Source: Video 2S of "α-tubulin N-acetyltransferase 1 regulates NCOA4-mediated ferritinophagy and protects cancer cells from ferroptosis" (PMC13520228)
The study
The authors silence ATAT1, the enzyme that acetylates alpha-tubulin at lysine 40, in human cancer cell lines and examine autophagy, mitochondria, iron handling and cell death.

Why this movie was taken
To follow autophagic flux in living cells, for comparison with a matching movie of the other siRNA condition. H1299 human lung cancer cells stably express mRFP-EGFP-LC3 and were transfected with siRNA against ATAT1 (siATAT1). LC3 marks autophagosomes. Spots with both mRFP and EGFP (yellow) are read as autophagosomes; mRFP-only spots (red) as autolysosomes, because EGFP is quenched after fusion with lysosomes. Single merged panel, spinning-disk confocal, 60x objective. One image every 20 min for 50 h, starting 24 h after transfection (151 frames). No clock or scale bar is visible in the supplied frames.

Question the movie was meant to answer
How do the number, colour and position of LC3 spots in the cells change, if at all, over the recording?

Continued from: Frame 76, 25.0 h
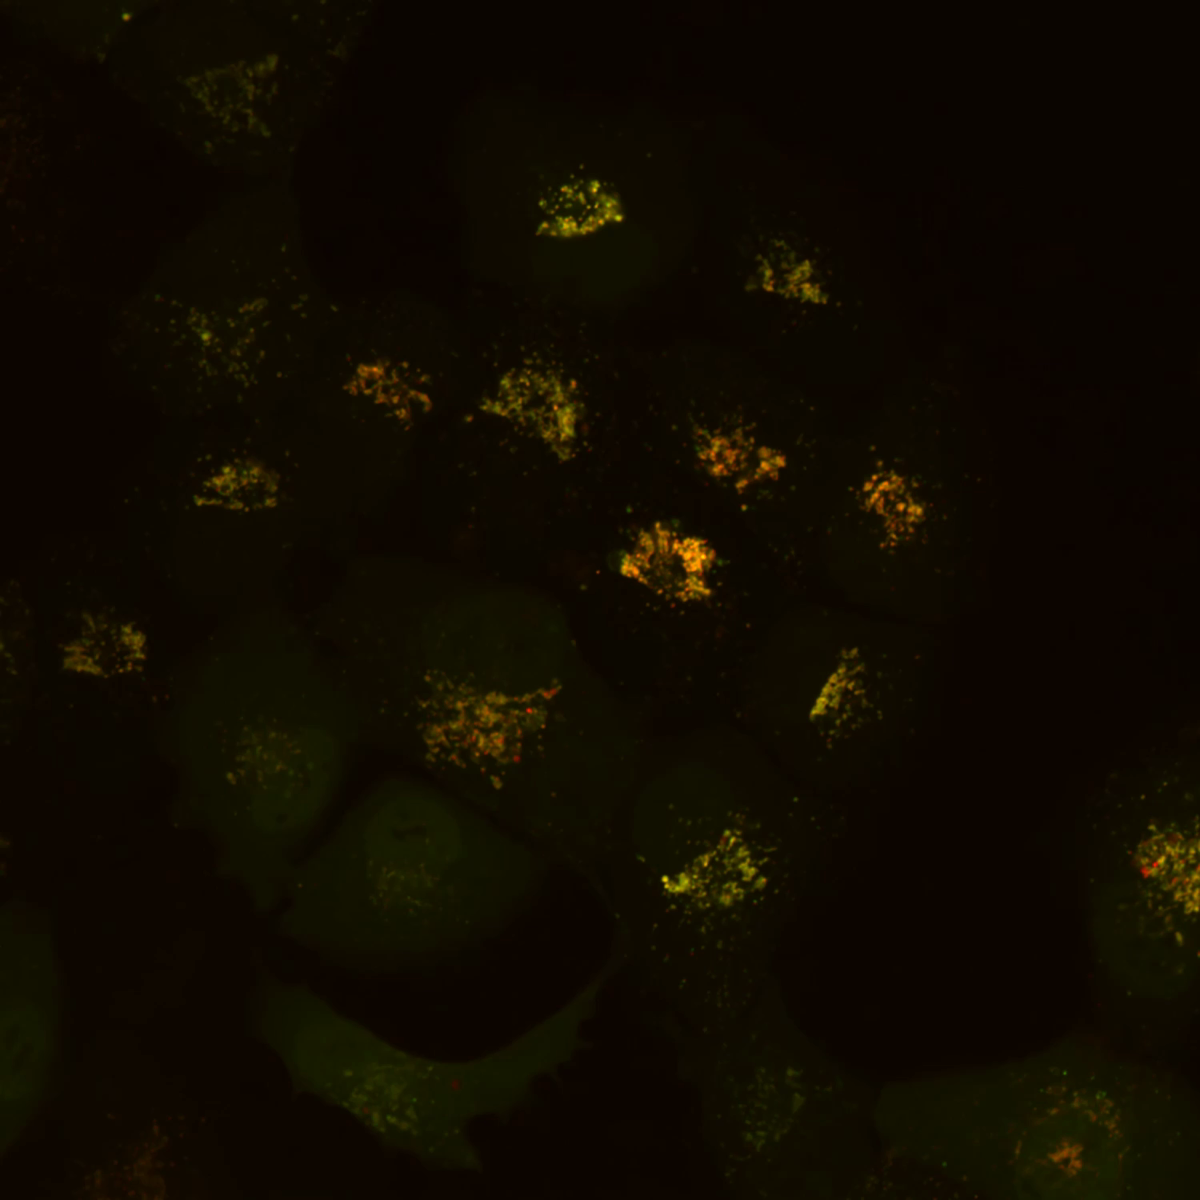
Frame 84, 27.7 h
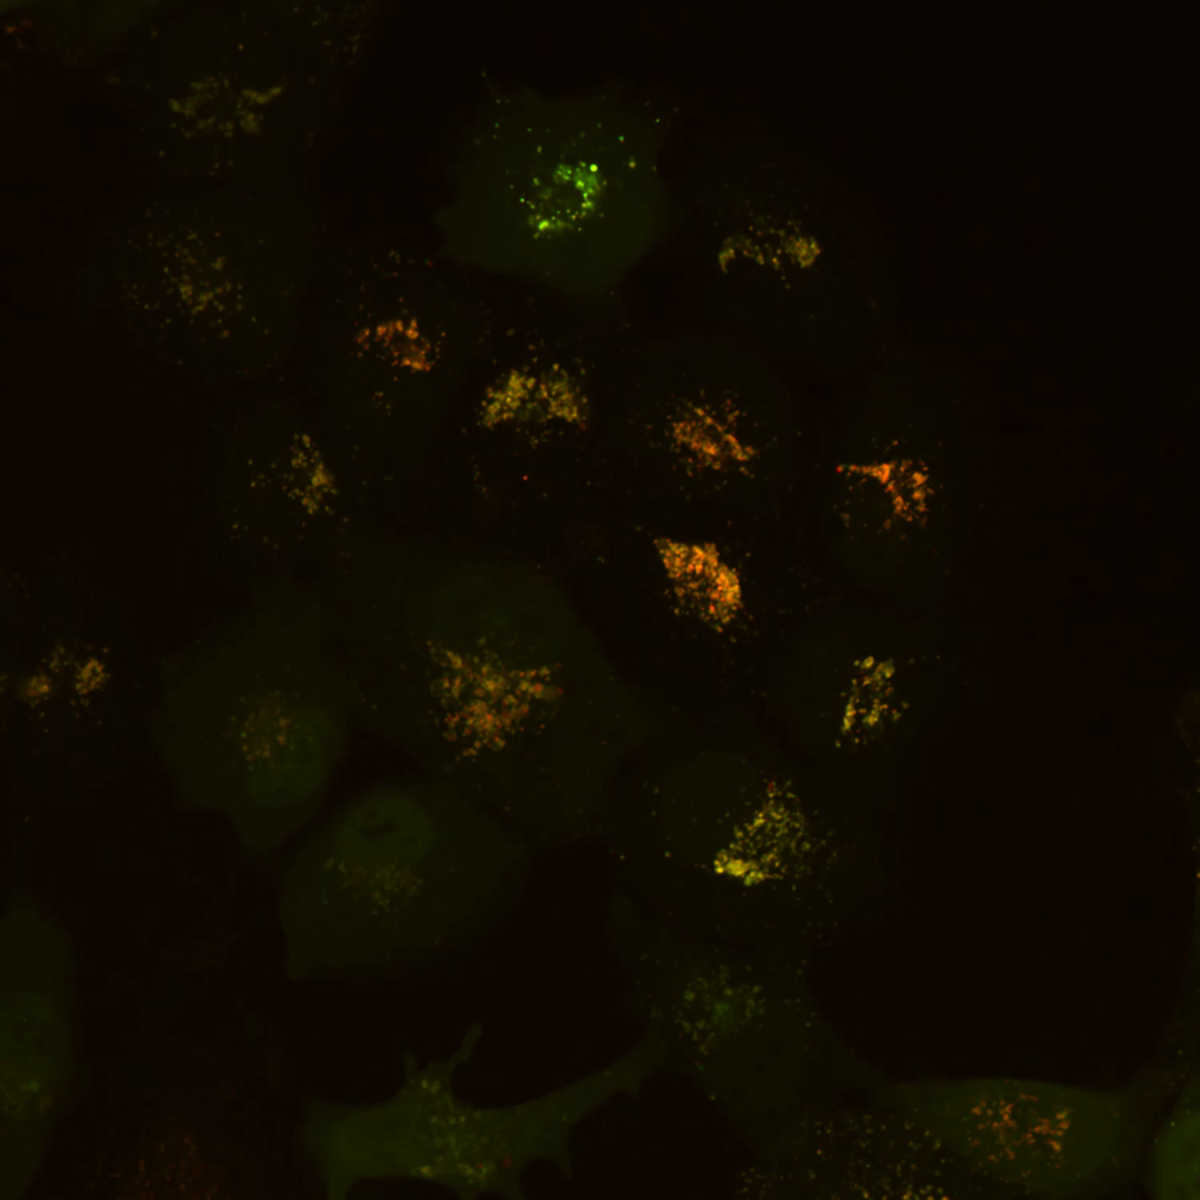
The top cell now departs from its neighbours: its LC3 spots become EGFP-dominant from about 26 h, as EGFP-rich spots also appear toward its edge and its diffuse LC3 brightens. By 27.7 h its crescent has opened into a sparser ring of coarse spots, and its margin looks spiky. Loss of lysosomal acidity could restore EGFP, but does not easily explain the falling mRFP contribution or the diffuse rise. A burst of new reporter is another possibility, because EGFP usually becomes fluorescent before mRFP. Stress is possible, but the cell is still attached and not overtly dying.

Acidification holds elsewhere. The central cell packs its horseshoe into a compact wedge that stays mRFP-leaning, and the mRFP-rich cell of the rightmost pair shifts further that way while its partner remains dual-positive. The lower-right cell's small mRFP-rich core loosens into scattered spots, so that clustering was transient although acidification persists. No cell in the group visibly divides.

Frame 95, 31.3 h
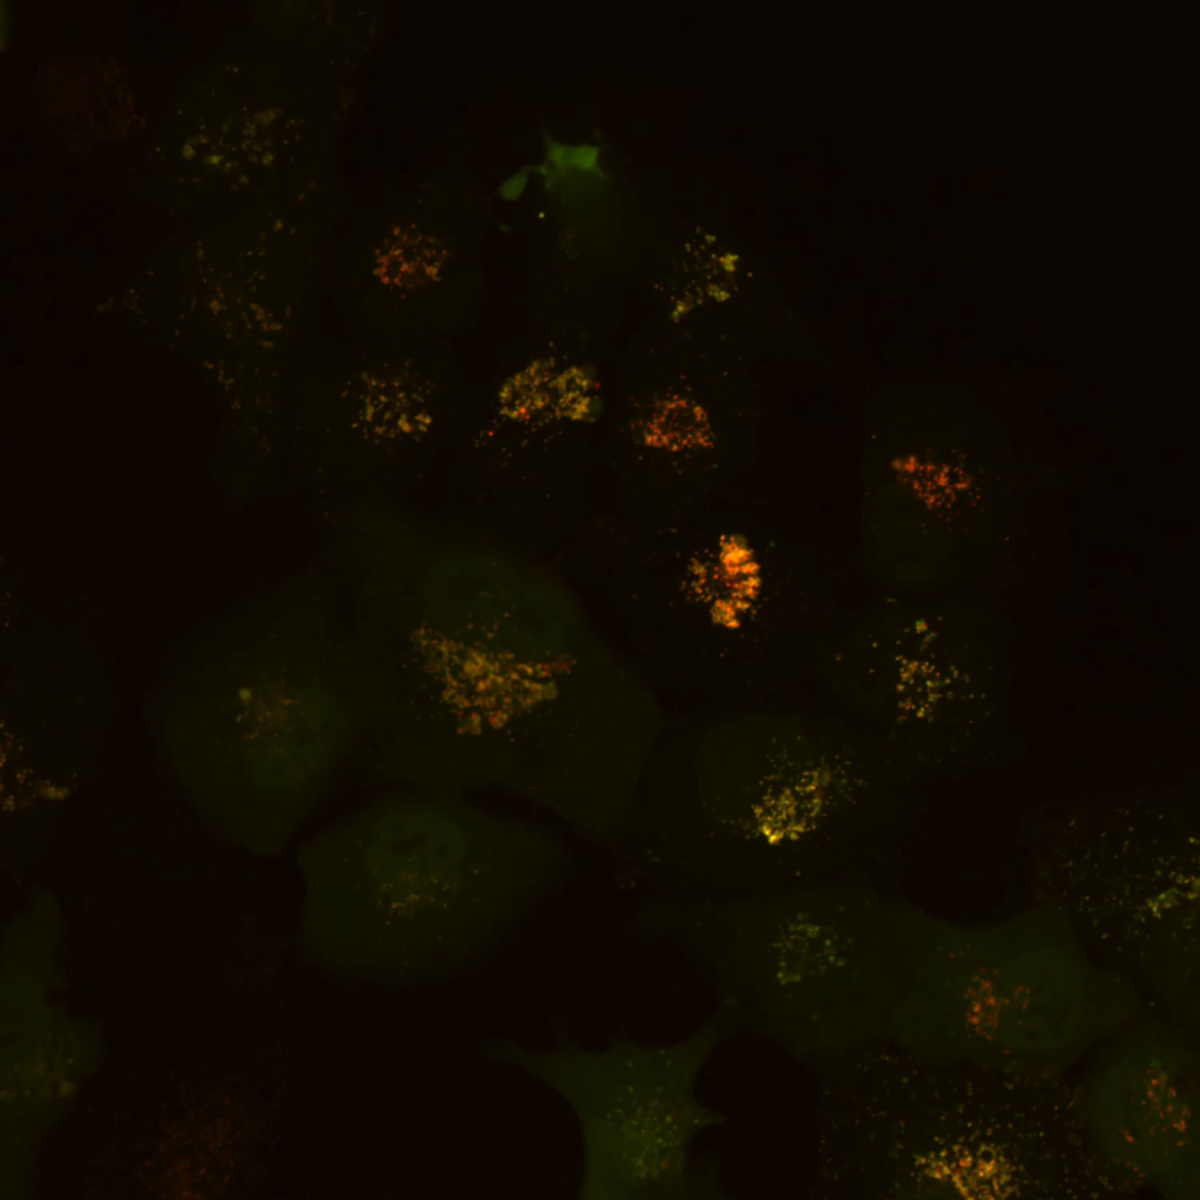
The top cell dies, so its EGFP-dominant phase now looks like a prelude to death rather than a shift in flux alone. Its coarse LC3 spots fade from about 28 h while diffuse LC3 keeps brightening and its margin stays spiky. Within 20 min, between 29.7 and 30 h, the spread body collapses into bleb-like lobes, and by 31.3 h only a shrunken remnant with one bulge remains, almost without spots. The speed and blebbing suggest apoptosis, but without a death marker other routes, including ferroptosis, remain possible. The remnant still holds some reporter, so its contents have not been entirely released. One death cannot be assigned to the siRNA.

Its neighbours survive, and acidification gains ground across the field: the mRFP-to-EGFP ratio of the spots rises from about 1.6 to 1.9. The central cell's wedge coarsens into mRFP-leaning lumps, probably from clustering or fusion of autolysosomes. The daughter right of centre and the mRFP-rich cell of the rightmost pair shift further toward mRFP, while the latter's partner stays dual-positive with looser spots.

The mRFP-rich cell toward the lower right divides. Its spots part into two groups at 28 h, a cleft separates two daughters by 28.7 h, and each regathers an mRFP-rich cluster by about 29.3 h, so inward transport again recovers quickly.

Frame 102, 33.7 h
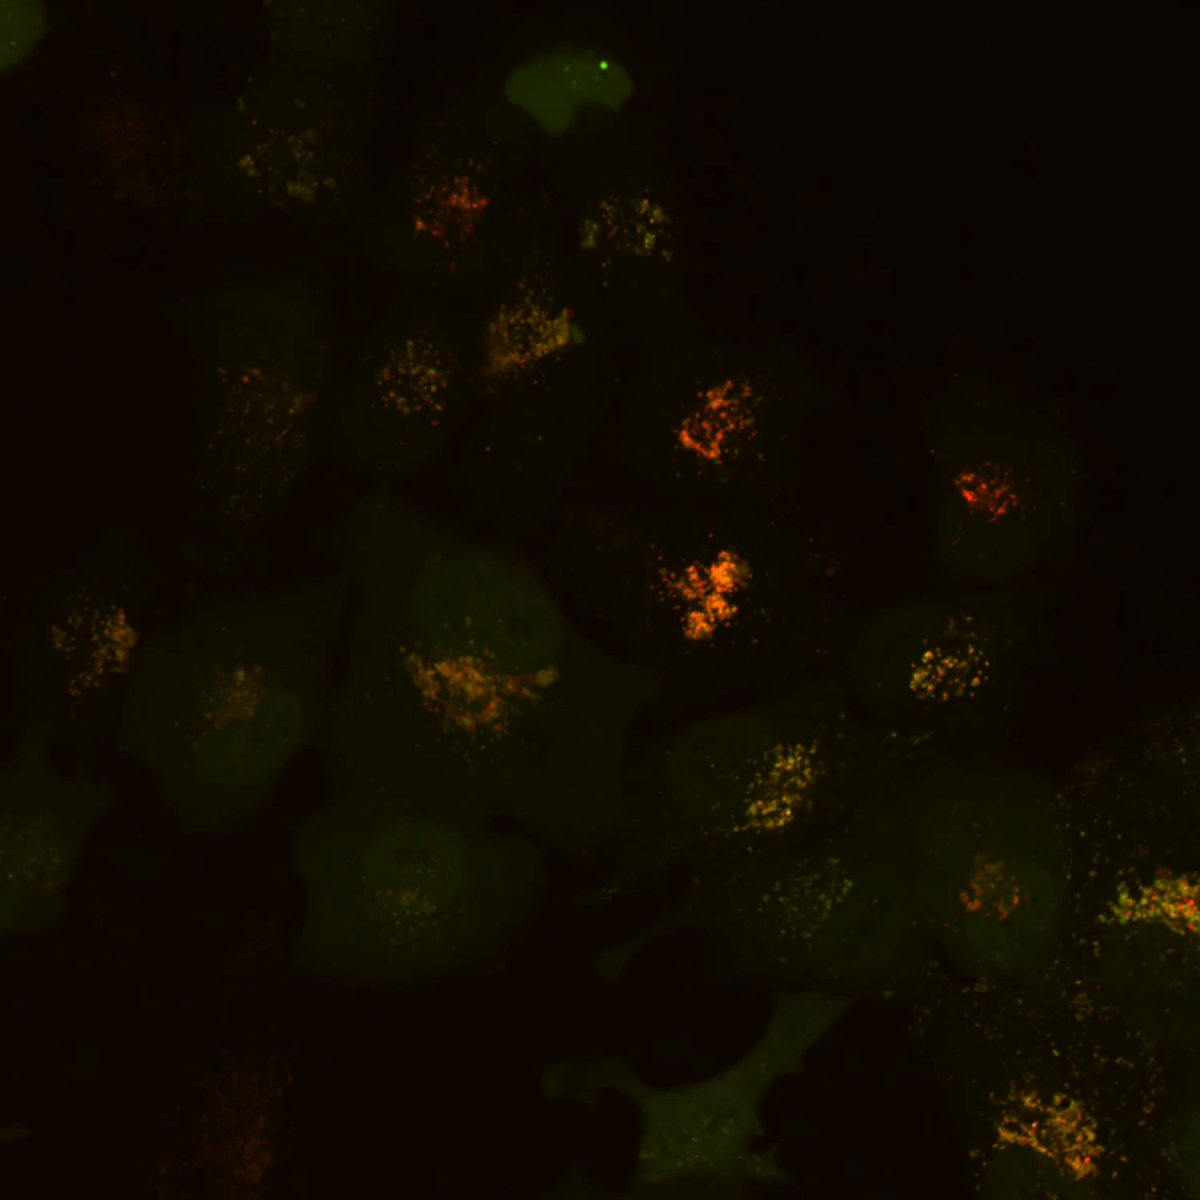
The top cell's remnant changes shape again, but nothing yet shows recovery. It contracts into a small rounded body by about 33 h, then within 40 min appears as a broad, smooth body roughly four times larger in section, still less than a quarter of the cell's area before collapse. It shows no spread margin, and LC3 is no longer clustered beyond one EGFP-rich spot and a few faint ones. Swelling late in death fits best; respreading after a reversible collapse is possible but less likely. Its total EGFP in the plane rises as it enlarges, so some of the body had probably lain out of focus. It still holds diffuse reporter, so gross rupture is unlikely so far.

Its neighbours keep acidifying autophagosomes. The central cell's lumps regroup into a lobed, strongly mRFP-leaning mass, and the daughter right of centre gains brighter, coarser mRFP-dominant spots. These autolysosomes probably accumulate because degradation lags behind delivery, though greater delivery could also explain it. The rightmost pair stays split, its mRFP-rich cluster compact and its partner mostly dual-positive. Inward transport thus continues while the cells migrate, and the elongated diffuse-LC3 cell remodels its protrusions without building a dense cluster.

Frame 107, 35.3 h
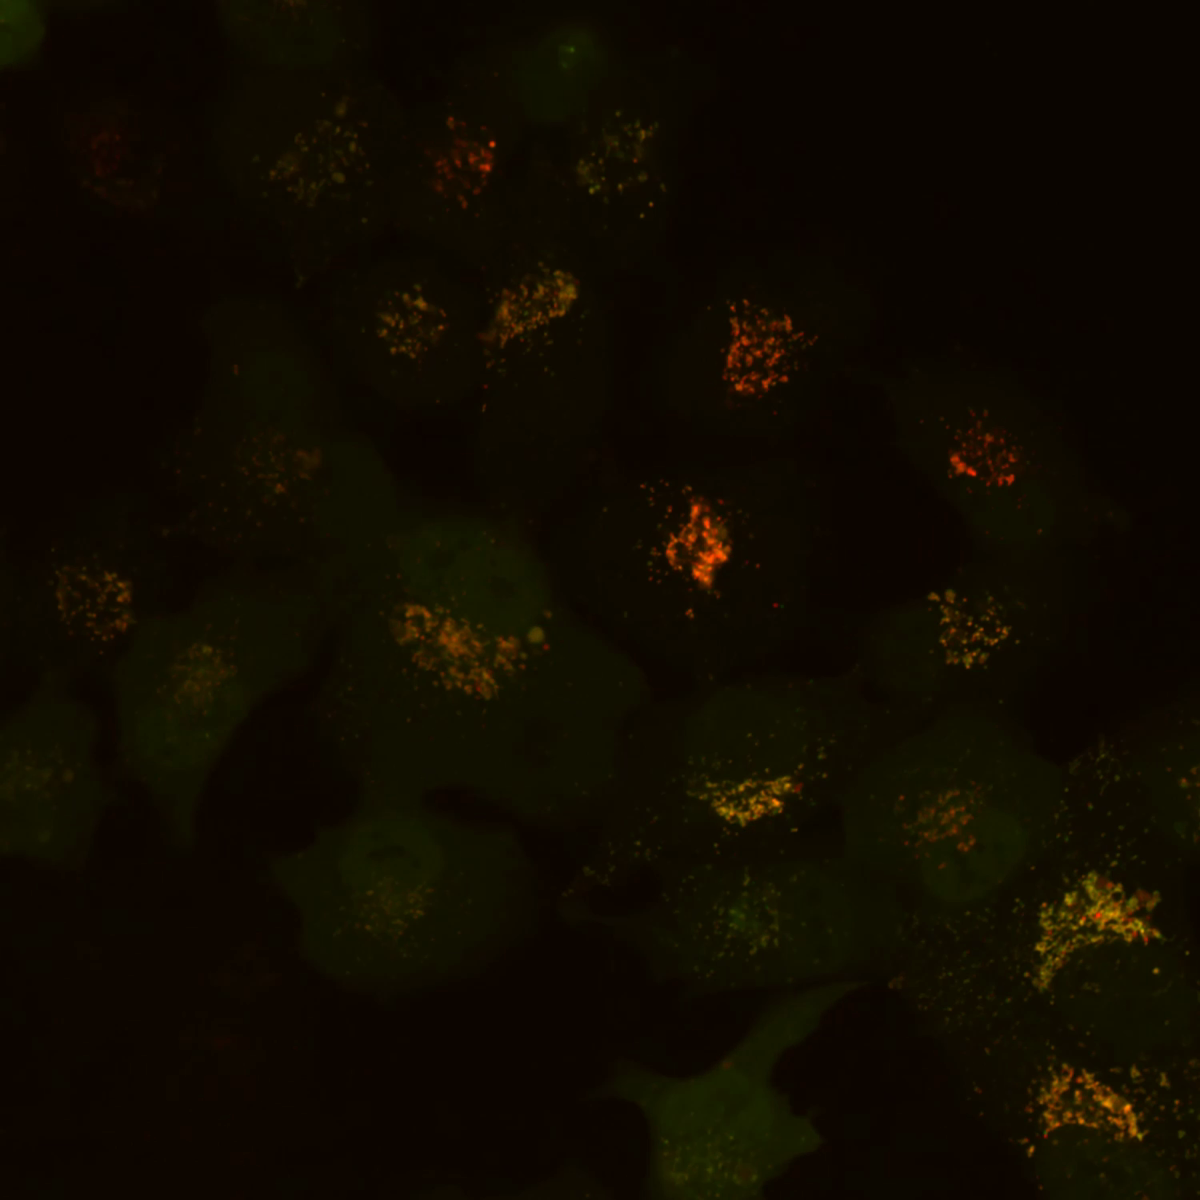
The top cell's remnant is probably losing its contents rather than respreading. Between 33.7 and 35.3 h its EGFP falls to about a third while its outline does not enlarge. Flattening would lower the signal per area only as the cell covered more ground, so leakage through a damaged membrane, or sinking out of focus, fits better. A small EGFP-rich focus appears inside by 35.3 h, but one focus is weak evidence of renewed autophagosome formation.

Elsewhere, acidification continues without emptying the clusters. The central cell's lobed mass narrows into a compact wedge, with more mRFP-leaning spots scattered around it. The daughter right of centre migrates away and its cluster loosens into discrete mRFP-rich spots, so its autolysosomes were at least partly clustered rather than all fused. In the rightmost pair, the dual-positive partner shifts slightly toward mRFP, narrowing the split I described. Inward transport persists: the dual-positive cell below them gathers its spots into a flattened band. No cell in the group visibly divides.

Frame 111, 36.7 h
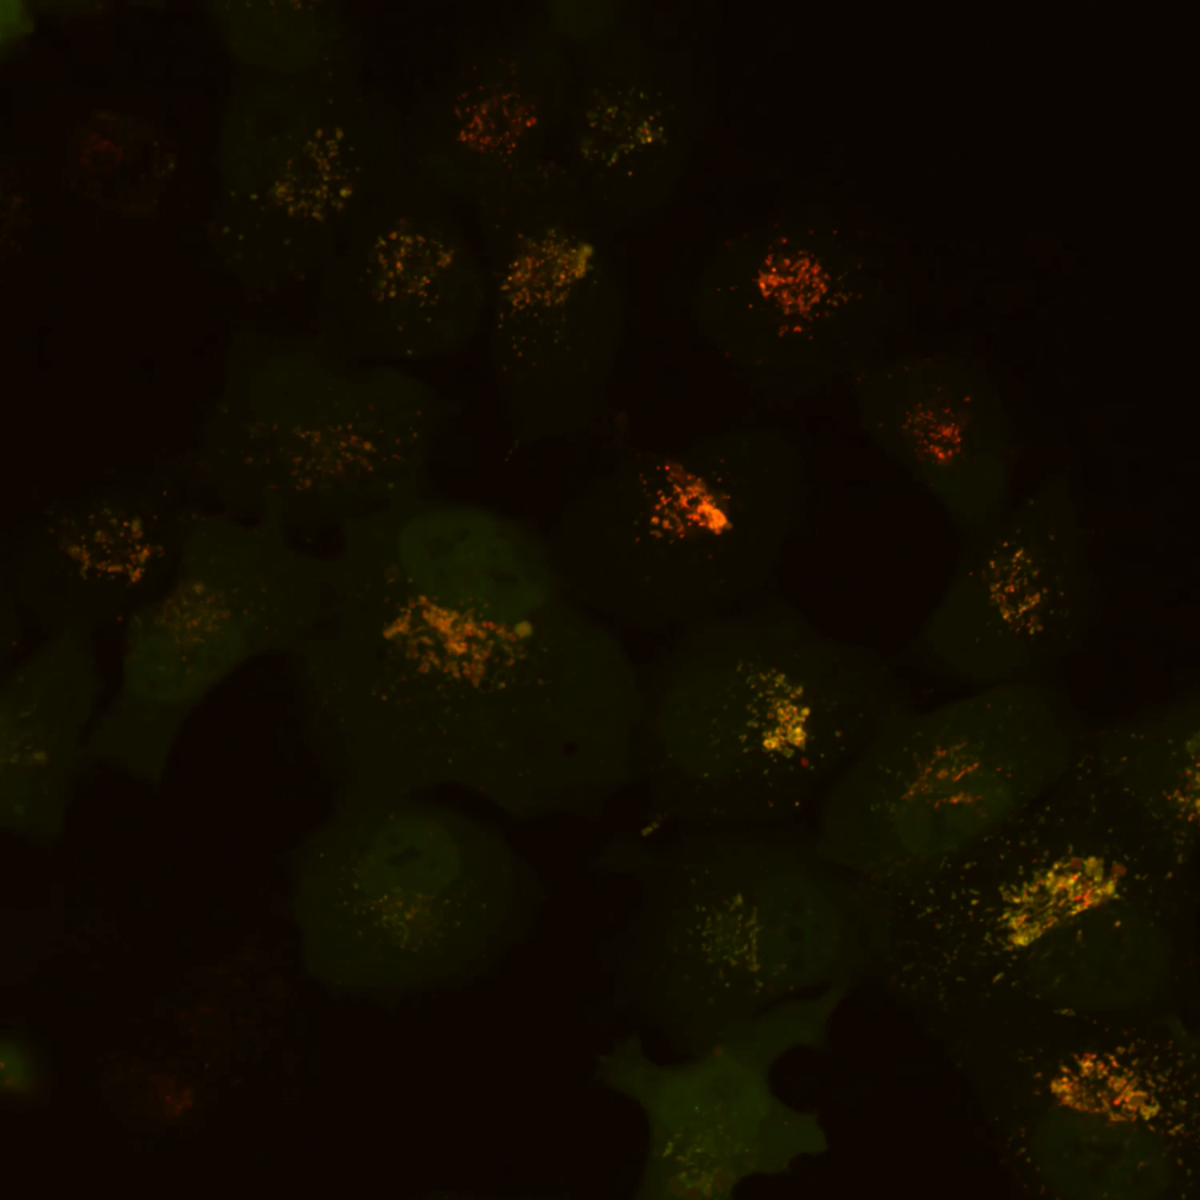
The cells keep repositioning their autophagosome clusters without emptying them, so inward transport looks adaptable rather than lost. In the dual-positive cell below the rightmost pair, the flattened band bends into an arc by 36.3 h, then becomes a compact upright cluster by 36.7 h. Turning of the microtubule-organising centre relative to the nucleus probably drives this, while EGFP remains largely unquenched. Its lower-right neighbour elongates as its mRFP-leaning spots fall into short rows, perhaps along microtubules, although movement during exposure could exaggerate the lines.

Acidification continues unevenly. The daughter right of centre regathers its loosened mRFP-rich spots around a denser core, so that dispersal was partly transient. The central cell keeps its strongly mRFP-leaning mass, and the rightmost pair's dual-positive partner edges further toward mRFP.

The top cell's remnant keeps fading at an unchanged size until about 36 h, then nearly leaves view. Its EGFP-rich focus does not persist and it regains neither spots nor a spread margin, so death with slow leakage remains the better reading, though loss of focus could add to the dimming.

